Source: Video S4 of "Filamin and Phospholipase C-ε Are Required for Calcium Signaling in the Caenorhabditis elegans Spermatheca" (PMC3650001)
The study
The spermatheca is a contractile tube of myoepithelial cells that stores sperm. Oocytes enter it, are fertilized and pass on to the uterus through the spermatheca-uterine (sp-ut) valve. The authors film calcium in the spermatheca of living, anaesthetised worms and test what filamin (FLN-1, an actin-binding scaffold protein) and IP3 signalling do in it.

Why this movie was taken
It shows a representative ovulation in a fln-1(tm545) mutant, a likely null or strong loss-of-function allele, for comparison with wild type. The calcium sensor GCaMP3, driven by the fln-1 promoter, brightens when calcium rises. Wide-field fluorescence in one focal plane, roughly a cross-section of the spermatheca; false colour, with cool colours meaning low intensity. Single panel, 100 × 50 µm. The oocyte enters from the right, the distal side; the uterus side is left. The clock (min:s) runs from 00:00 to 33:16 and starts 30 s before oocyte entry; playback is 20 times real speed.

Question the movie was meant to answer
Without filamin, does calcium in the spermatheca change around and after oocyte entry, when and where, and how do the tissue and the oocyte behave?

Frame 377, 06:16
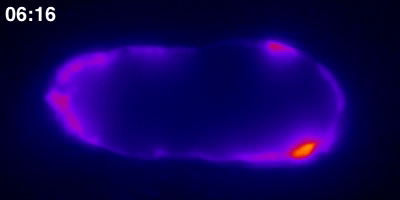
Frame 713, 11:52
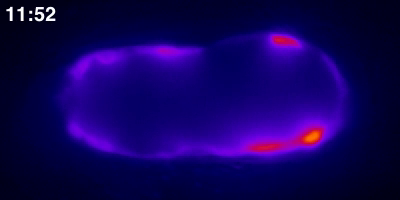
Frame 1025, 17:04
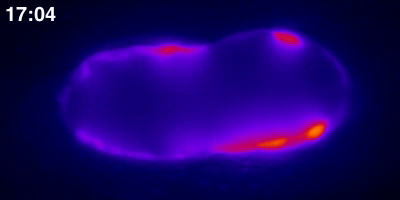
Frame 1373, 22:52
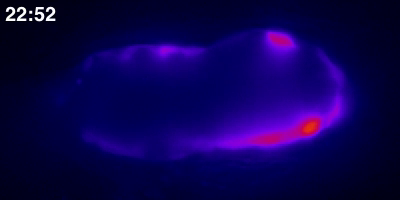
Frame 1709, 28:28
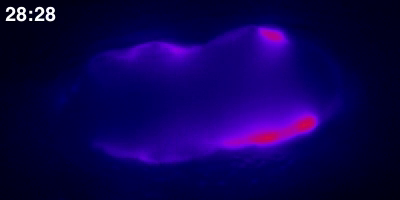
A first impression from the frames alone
The sac slowly becomes peanut-shaped although no pulse squeezes it. Seen: at 06:16 this flank is only slightly indented. By 15:12 there is a clear notch at the distal edge of the pulsing mid-bag patch, and by 24:40 to 33:16 a pronounced dome bulges beyond it. By eye the relief from notch to dome grows from about 2 to about 6 µm and the waist loses roughly 2 µm. The notch persists between pulses. Inference: repeated calcium may build slow tonic tension in some wall cells, while weaker or slack cells next to them bulge. Force would then be generated locally but spread unevenly, a different failure from having no contraction. The notes test for narrowing pulse by pulse and miss this minutes-scale deformation. An egg changing shape, external body pressure or drift of the focal plane could also contribute.

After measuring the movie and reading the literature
Slow waist looks mostly like shifting focus
In this one mutant sac, the waist that seems to tighten over minutes springs back to about 29 µm at all three large steps, together with changes in the imaged plane, while the sac rotates; slow calcium-driven tightening is therefore not shown, although a small true deepening of the notch remains possible.

What cannot be tested comes first: there is one fln-1 sac, one focal plane and no depth stack, so the cause of the slow deformation cannot be proved from this movie.

Without filamin the egg stays in the spermatheca while calcium pulses run for many minutes. The first reader saw the sac become peanut-shaped and proposed lasting tension in some wall cells, with slack neighbours bulging. The shape is there: raw relief from notch to dome grows from 2.0 to 5.5 µm by 26 min. 

Three findings change its meaning. The sac rotates by about 14 degrees, lifting the dome on this flank. The waist narrows and then rebounds: three steps, at 16.1, 26.6 and 32.0 min, stand clearly above noise, and after each the waist is 28.8 to 29.2 µm, against 28.7 at 6 min. At 3 of 3, texture outside the sac changes as well, weakly at 32.0, without sideways motion, and the outline enlarges on both flanks and at the ends. I infer refocusing or movement of the worm in depth, and drift between steps. A return-to-plane test supports this at 32.0 min and is mixed at the others. Third, the notch precedes the mid-bag pulses, at 1.6 µm by 2-3 min, and a similar notch on the other displayed flank of the fln-1;plc-1 sac stays at about 2.4 to 2.8 µm from 1 to 33 min although its calcium trace is nearly flat. 

Several measurements go against a pure artefact. After the plane shifts, hull depth still rises from 1.5 to about 2.4 µm, the proximal shoulder of the notch rises by 1.7 µm, and bright flank peaks come 3 µm closer. The sac widens proximally by 1.6 µm and narrows at the dome by 1.5 µm. So it does change shape, but the dome does not swell. Egg contents moving towards the valve would do this, and the legend reports such movement; I have not tested it. Two further dips in outside texture, at 13.4 and 14.4 min, bring no waist step, so not every disturbance is a plane shift of this kind.

The paper says the late pulses fail to constrict the sac significantly; a stable waist in this one movie agrees with that. It reports neither notch nor rotation. A plc-1;mel-11 sac in Figure 8C shows an uncommented indentation. Later work finds direction-dependent loss of junction tension after fln-1 depletion, with no slow notch in the passages read. The finding is best filed as mostly an imaging effect on a notch already there.

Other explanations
1. Tonic tension in pulsing cells with slack dome cells (first reader): 0.1. For: residual hull depth +0.9 µm; peak-to-peak fall. Against: waist unchanged after 3 of 3 plane shifts; notch precedes pulses; dome side flat after tilt correction and dome width falls, so the dome does not bulge; S6 notch with few transients.
2. Egg contents shifting towards the valve, swelling the proximal side: 0.4 for the residual change only. For: proximal width +1.6 µm, dome -1.5 µm, proximal shoulder of notch +1.7 µm; legend says the oocyte moves slightly towards the valve. Untested directly.
3. Real contraction with sudden yielding: 0.05. Against: outside texture changes; outline enlarges all round; mean intensity flat at 16:08.
4. Glow moving the edge: small; pulse-width correlation 0.33 and 0.19, about 0.1 µm per SD.
5. Splice: no duplicate frames; a gap is not excluded beyond the continuous printed clock.

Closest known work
Nearest opened: PMC11518831 (passages): laser cutting shows fln-1 RNAi lowers apical junction tension, mainly on membranes perpendicular to the long axis. Same: uneven force in this tissue without filamin. Differs: no slow notch and no time course beside calcium in the passages read. PMC7444582 (passages): GSA-1/PKA, calcium and contractility; no notch found. PMC7926293 and PMC2957521 could not be opened. What is left as new: only an unproven residual deepening of about 0.9 µm in one sac.

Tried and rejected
Raw dome relief as evidence (14 degree rotation). Waist trend (rebounds). Five steps, as in my first draft: cut to three, because those at 5 and 11 min are near noise. Regular 5.3 min timing as proof of acquisition blocks: loose fit, not used. Sideways drift: 1.4 px or less at the three steps. Upper-flank tracing in S6 and S5 tracing are weak, so the S6 lower flank carries the comparison. S6 small step calls (0.5-0.8 µm) are within tracing scatter. S2, S3, S9 not opened.

